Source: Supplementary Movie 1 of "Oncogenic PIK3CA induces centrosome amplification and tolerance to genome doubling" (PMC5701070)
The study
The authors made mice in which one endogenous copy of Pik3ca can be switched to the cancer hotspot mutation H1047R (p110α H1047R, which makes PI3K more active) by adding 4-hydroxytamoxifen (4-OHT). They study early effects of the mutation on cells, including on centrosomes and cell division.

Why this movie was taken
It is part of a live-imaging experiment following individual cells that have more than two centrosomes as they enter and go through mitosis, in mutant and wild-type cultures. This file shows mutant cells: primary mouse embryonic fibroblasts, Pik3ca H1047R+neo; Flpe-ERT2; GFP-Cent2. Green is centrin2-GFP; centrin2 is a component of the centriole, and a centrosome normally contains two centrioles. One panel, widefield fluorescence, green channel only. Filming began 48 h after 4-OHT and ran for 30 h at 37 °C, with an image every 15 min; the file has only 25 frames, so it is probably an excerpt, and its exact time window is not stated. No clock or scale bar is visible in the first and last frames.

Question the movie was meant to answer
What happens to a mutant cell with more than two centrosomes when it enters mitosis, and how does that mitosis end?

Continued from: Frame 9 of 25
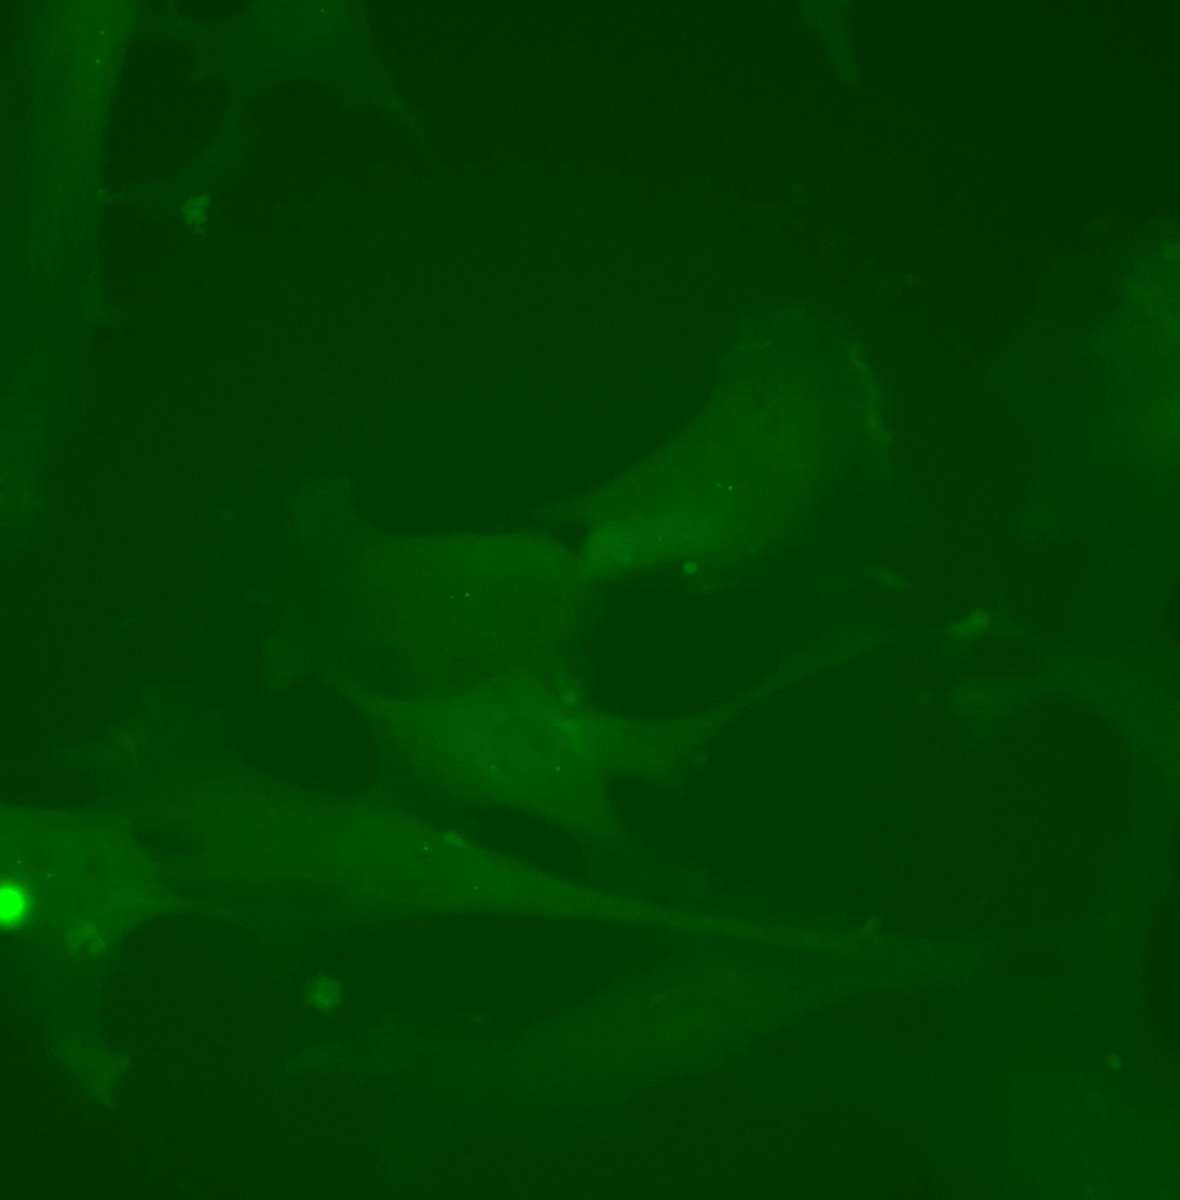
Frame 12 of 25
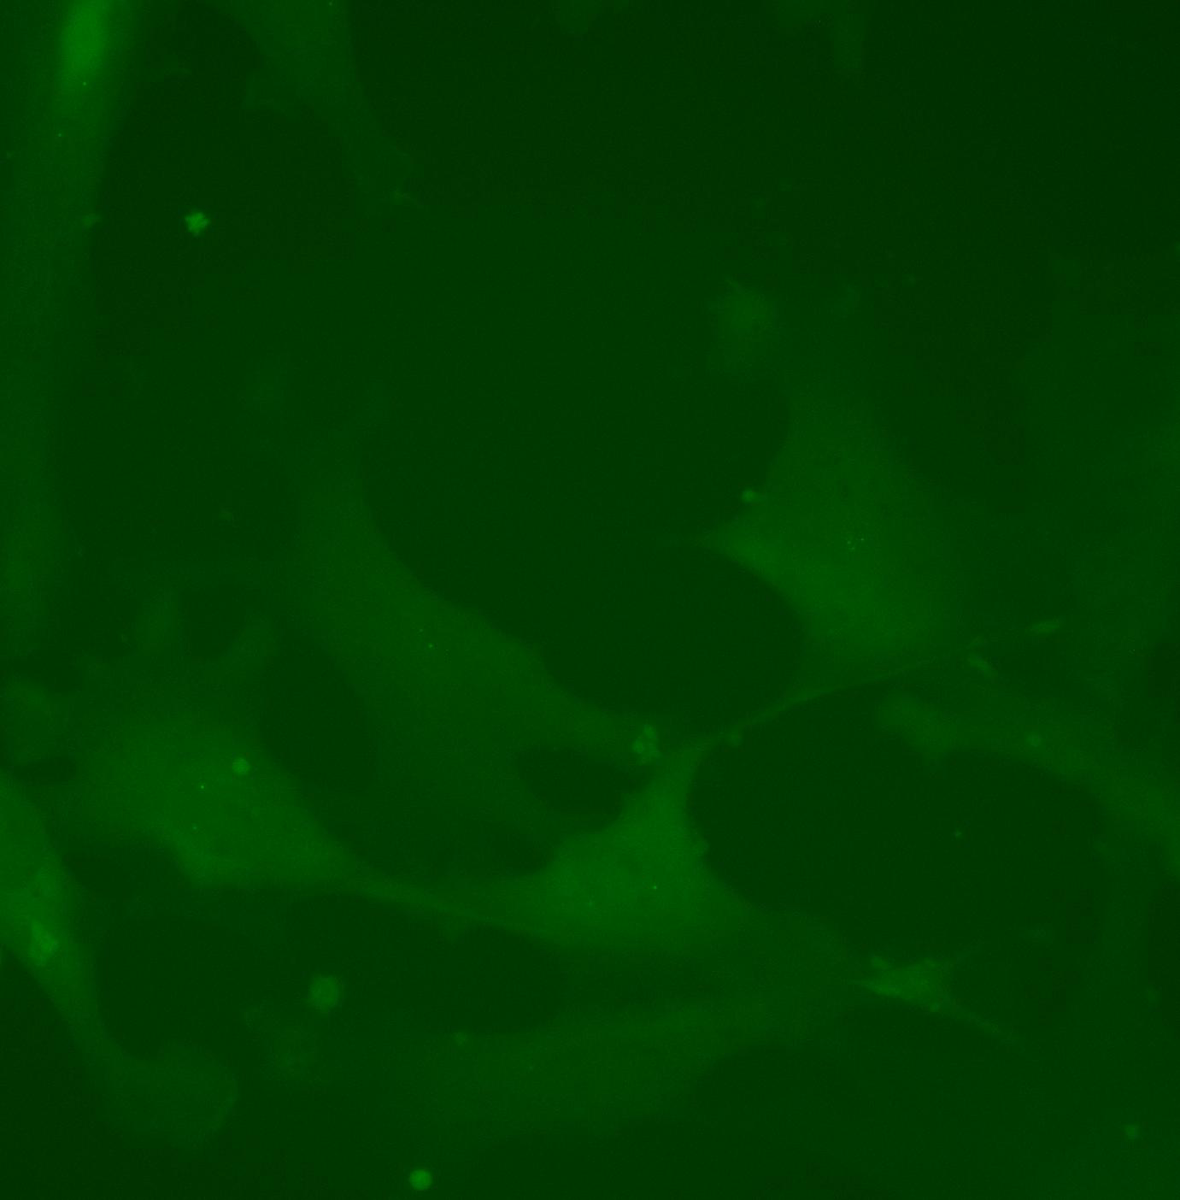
The two clear daughters have come apart and crawl away as separate interphase fibroblasts, so this mitosis probably ended in cytokinesis rather than bridge regression. The gap at their junction opened first, then widened as the right daughter drew its side into a pointed tail. ESCRT-III abscission or migratory traction could have severed the bridge, though a very thin remnant might be invisible.

Centrin2-GFP now better supports unequal inheritance. The left daughter keeps one close pair, probably one centrosome with two centrioles. The right daughter resolves into a small cluster of up to four puncta as it spreads. Four and two add up to the six puncta counted in the mother before she rounded, so the right daughter probably took two centrosomes and the left one, although focus still limits the count in any single image.

The compact neighbour keeps two separated puncta and a long process while shifting down and away from the left daughter. No bridge connects it to either sister, as expected for a bystander.

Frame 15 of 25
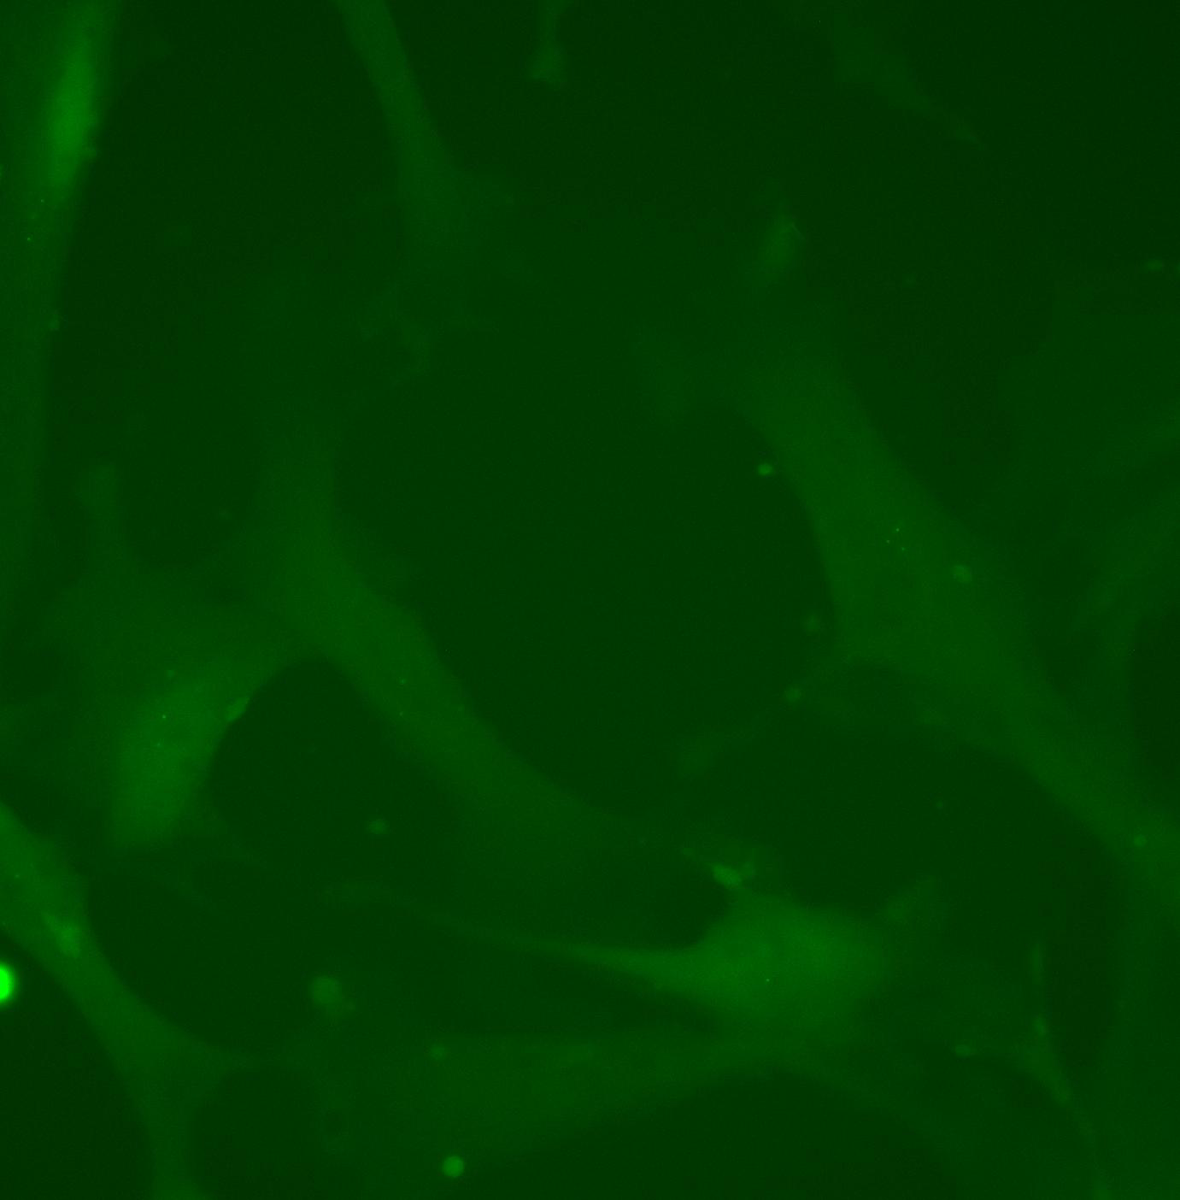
The two clear daughters are behaving as independent interphase fibroblasts, with no re-fusion or return to rounding, so the mitosis still looks like a completed division. The right daughter pulls in the pointed tail it trailed toward its sister and elongates, while the left daughter also narrows.

The right daughter still carries a tight cluster of about four centrin2-GFP puncta. Because a newborn G1 cell should hold only two centrioles, this strengthens the case for an inherited extra centrosome. The left daughter keeps two puncta that drift apart and together and now lie nearly twice as far apart as in frame 12. In other cells the two centrioles of each daughter separate and move during and after cytokinesis (PMC2893098), which probably explains this better than new duplication.

The elongated neighbour abruptly retracts its long tail and thickens, ending its contact with the compact cell. The compact cell loses its thin process toward the right daughter and crawls away, trailing a new long tail. Only one of its puncta is now sharp, probably because of focus.

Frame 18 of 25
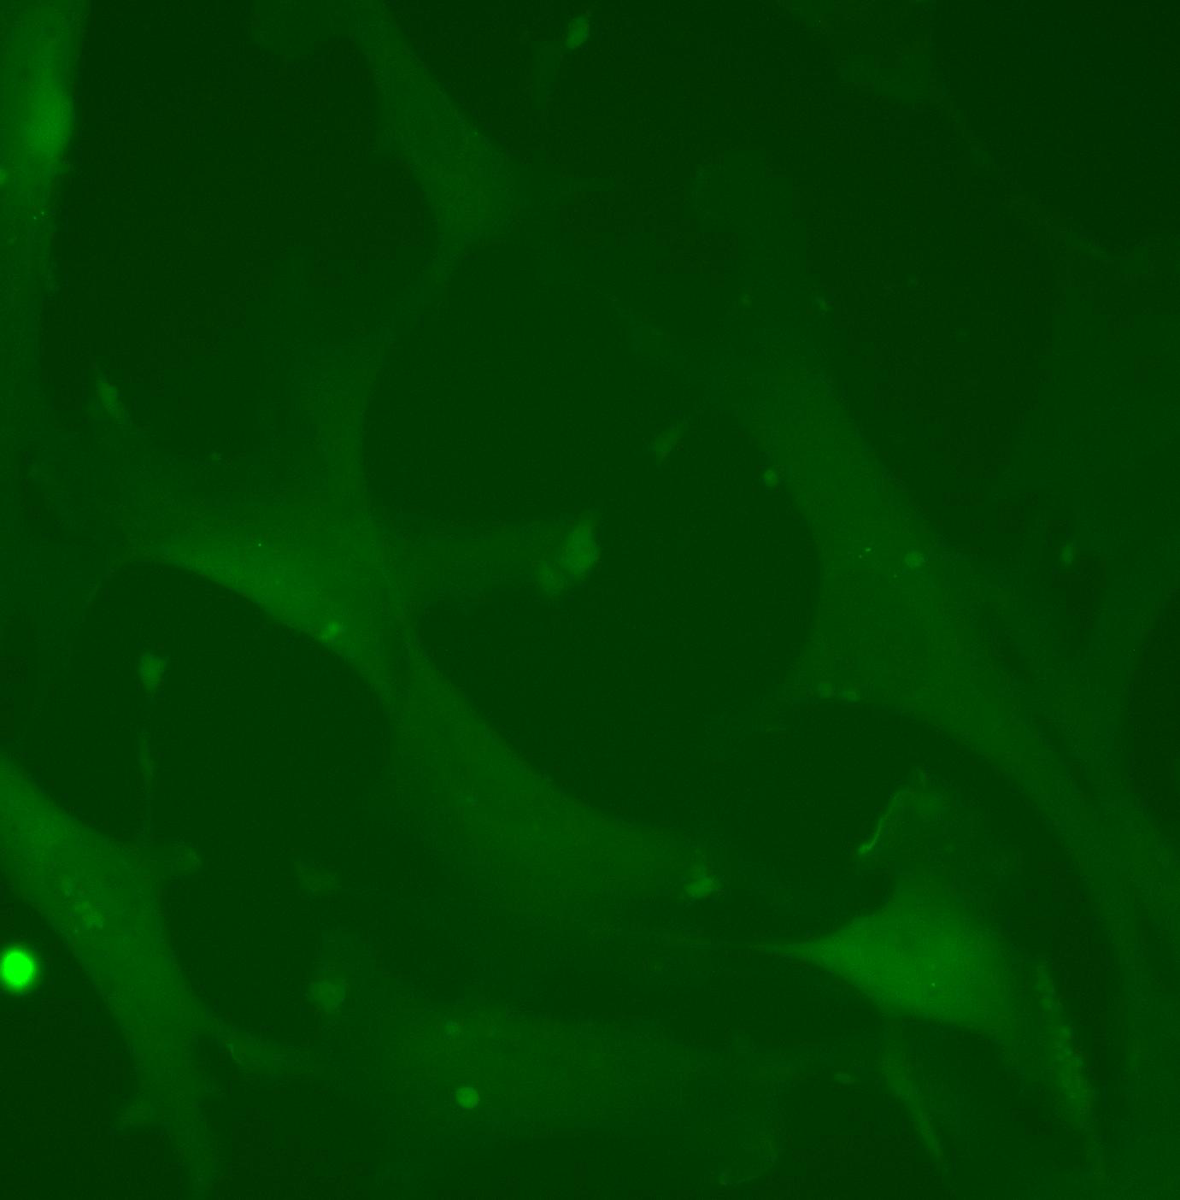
The two daughters remain separate interphase fibroblasts: neither rounds up again nor rejoins its sister, so the division still looks complete. The right daughter stays broadly spread and keeps several closely grouped centrin2-GFP puncta; four could still be counted one image earlier (frame 17), and three are clear now. The group has persisted, which favours a retained extra centrosome. The left daughter's two puncta shift with its body as it crawls, then fade, probably out of focus.

The neighbour beside the left daughter moves most. It detaches its lower end and turns toward the left daughter, its free edge tightening into a smooth arc, as expected when actomyosin pulls between remaining adhesions. A new process beyond their overlap could belong to either cell. Another fibroblast briefly extends a process into the vacated space, which then thins to a beaded thread.

The compact neighbour crawls farther away as its tail shortens and raises a ruffled lamella toward the right daughter, still with one sharp punctum.

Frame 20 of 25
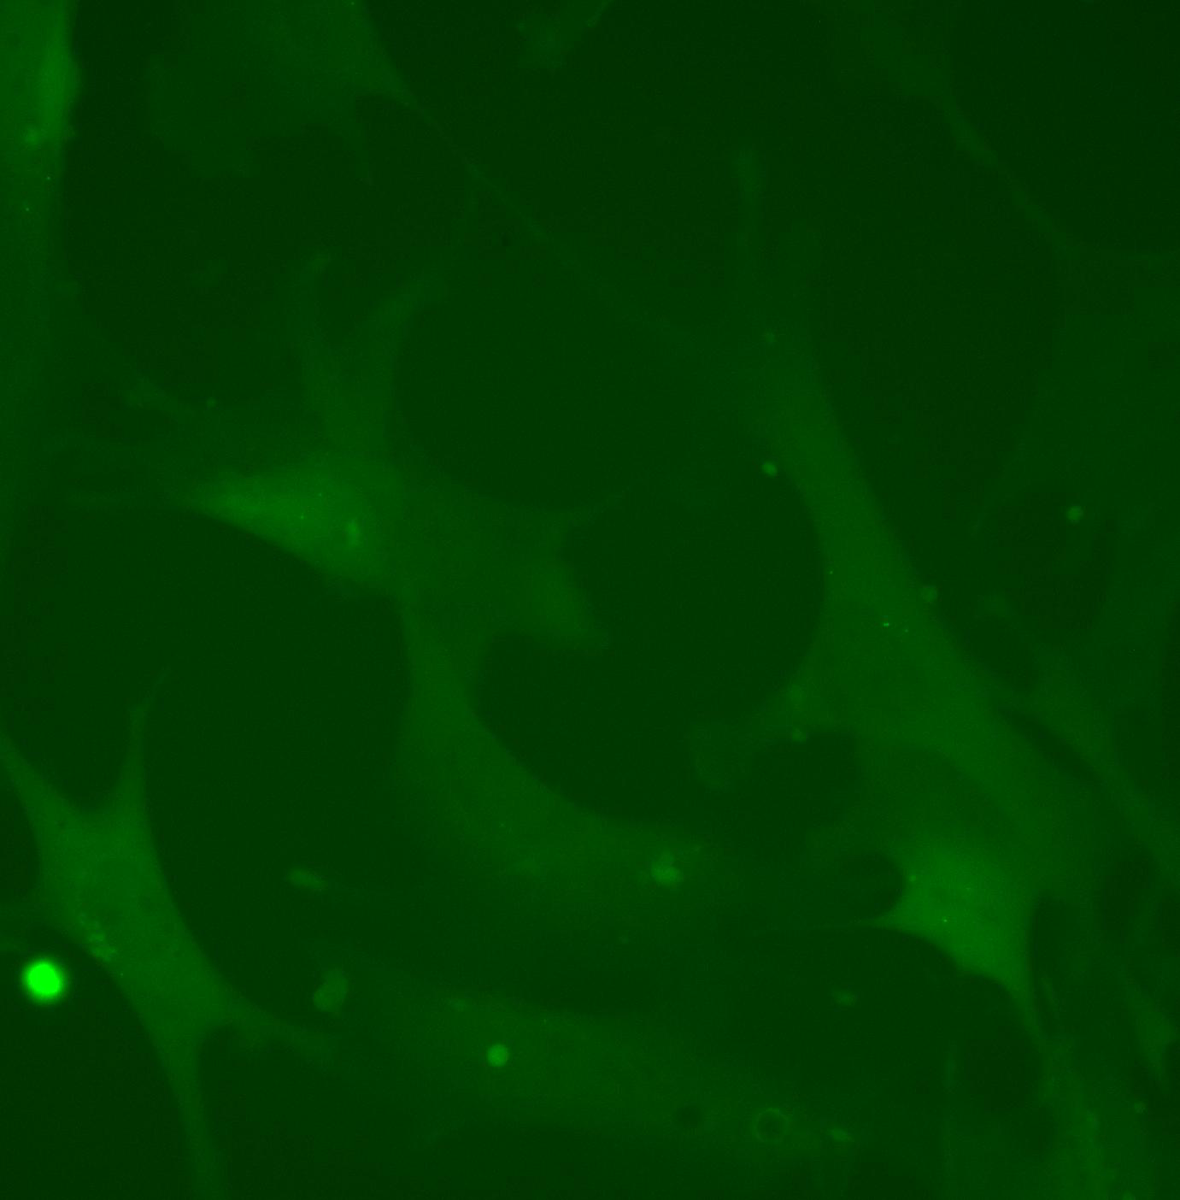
Both daughters remain separate and spread, with no sign of re-fusion or another mitosis. The right daughter narrows its upper part and pushes a thin ruffled lamella from its lower flank. Its centrin2-GFP group travels with it, now showing one bright focus beside fainter ones, so the extra centrosome is still likely but cannot be counted here. The left daughter's puncta are not clear.

The compact neighbour again shows two separate puncta over its body, so its single punctum earlier was probably a focus effect, not centriole loss; a larger bright spot at its margin is probably an aggregate. Its leftward tail shortens and it moves against or under the right daughter through migration.

Actomyosin turnover dominates elsewhere. The lower-left fibroblast, whose process had thinned to a beaded thread, pushes out a broad ruffled one, then quickly pulls it back to a taper, probably because its new adhesions failed to hold. The neighbour beside the left daughter thickens but stays tethered, so this looks like contraction, not mitotic rounding.

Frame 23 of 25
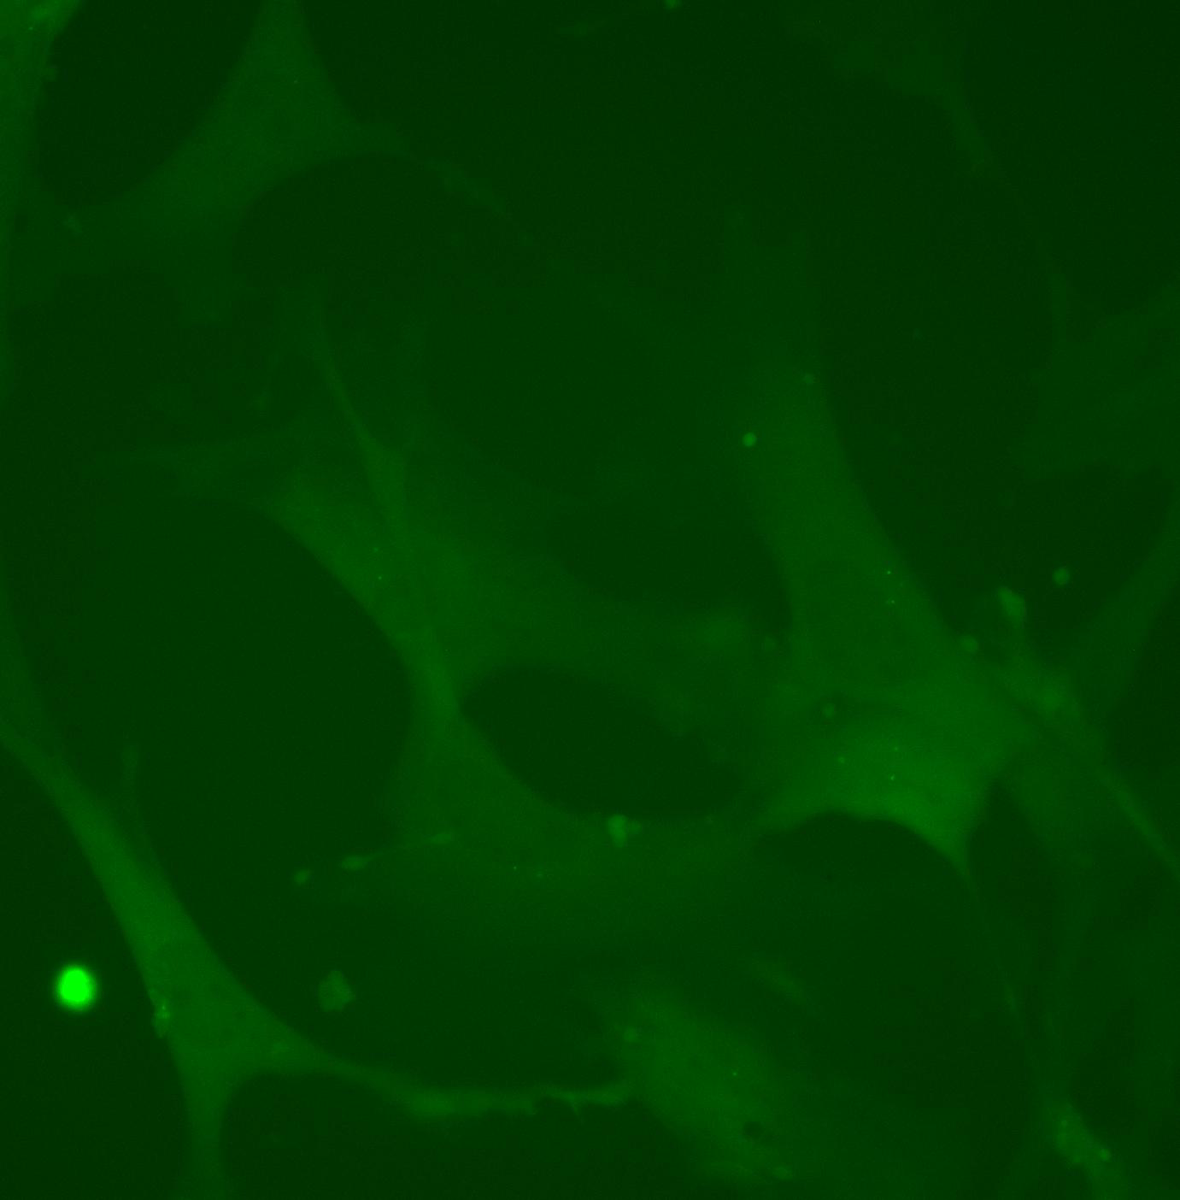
The daughters stay separate and in interphase, still with no re-fusion or second mitosis. The right daughter's centrin2-GFP supports an inherited extra centrosome: one image after the last note (frame 21) it shows four puncta as two close pairs set apart beside its single nucleus, then three in frame 22. Only two are clear now with a dim third, so the loss is one of focus. Two pairs are what two centrosomes should look like. The compact neighbour broadens beneath or against it, pulling its free edge into an arc and keeping a close pair of puncta of its own plus a spot apart.

The neighbour beside the left daughter becomes flatter and dimmer as a process reaches across toward the right daughter. This supports contraction followed by re-spreading, not mitotic rounding.

The lower-left fibroblast lets its earlier upward process dwindle to a spike and extends a different one sideways, narrowing its body, so it redirects its protrusion. This process meets the elongated bottom cell, whose near end then retracts abruptly within one frame. Adhesion release under myosin tension, or contact-induced repulsion, could explain this; the thin ragged strand between them may partly be the bottom cell's retraction fibre.

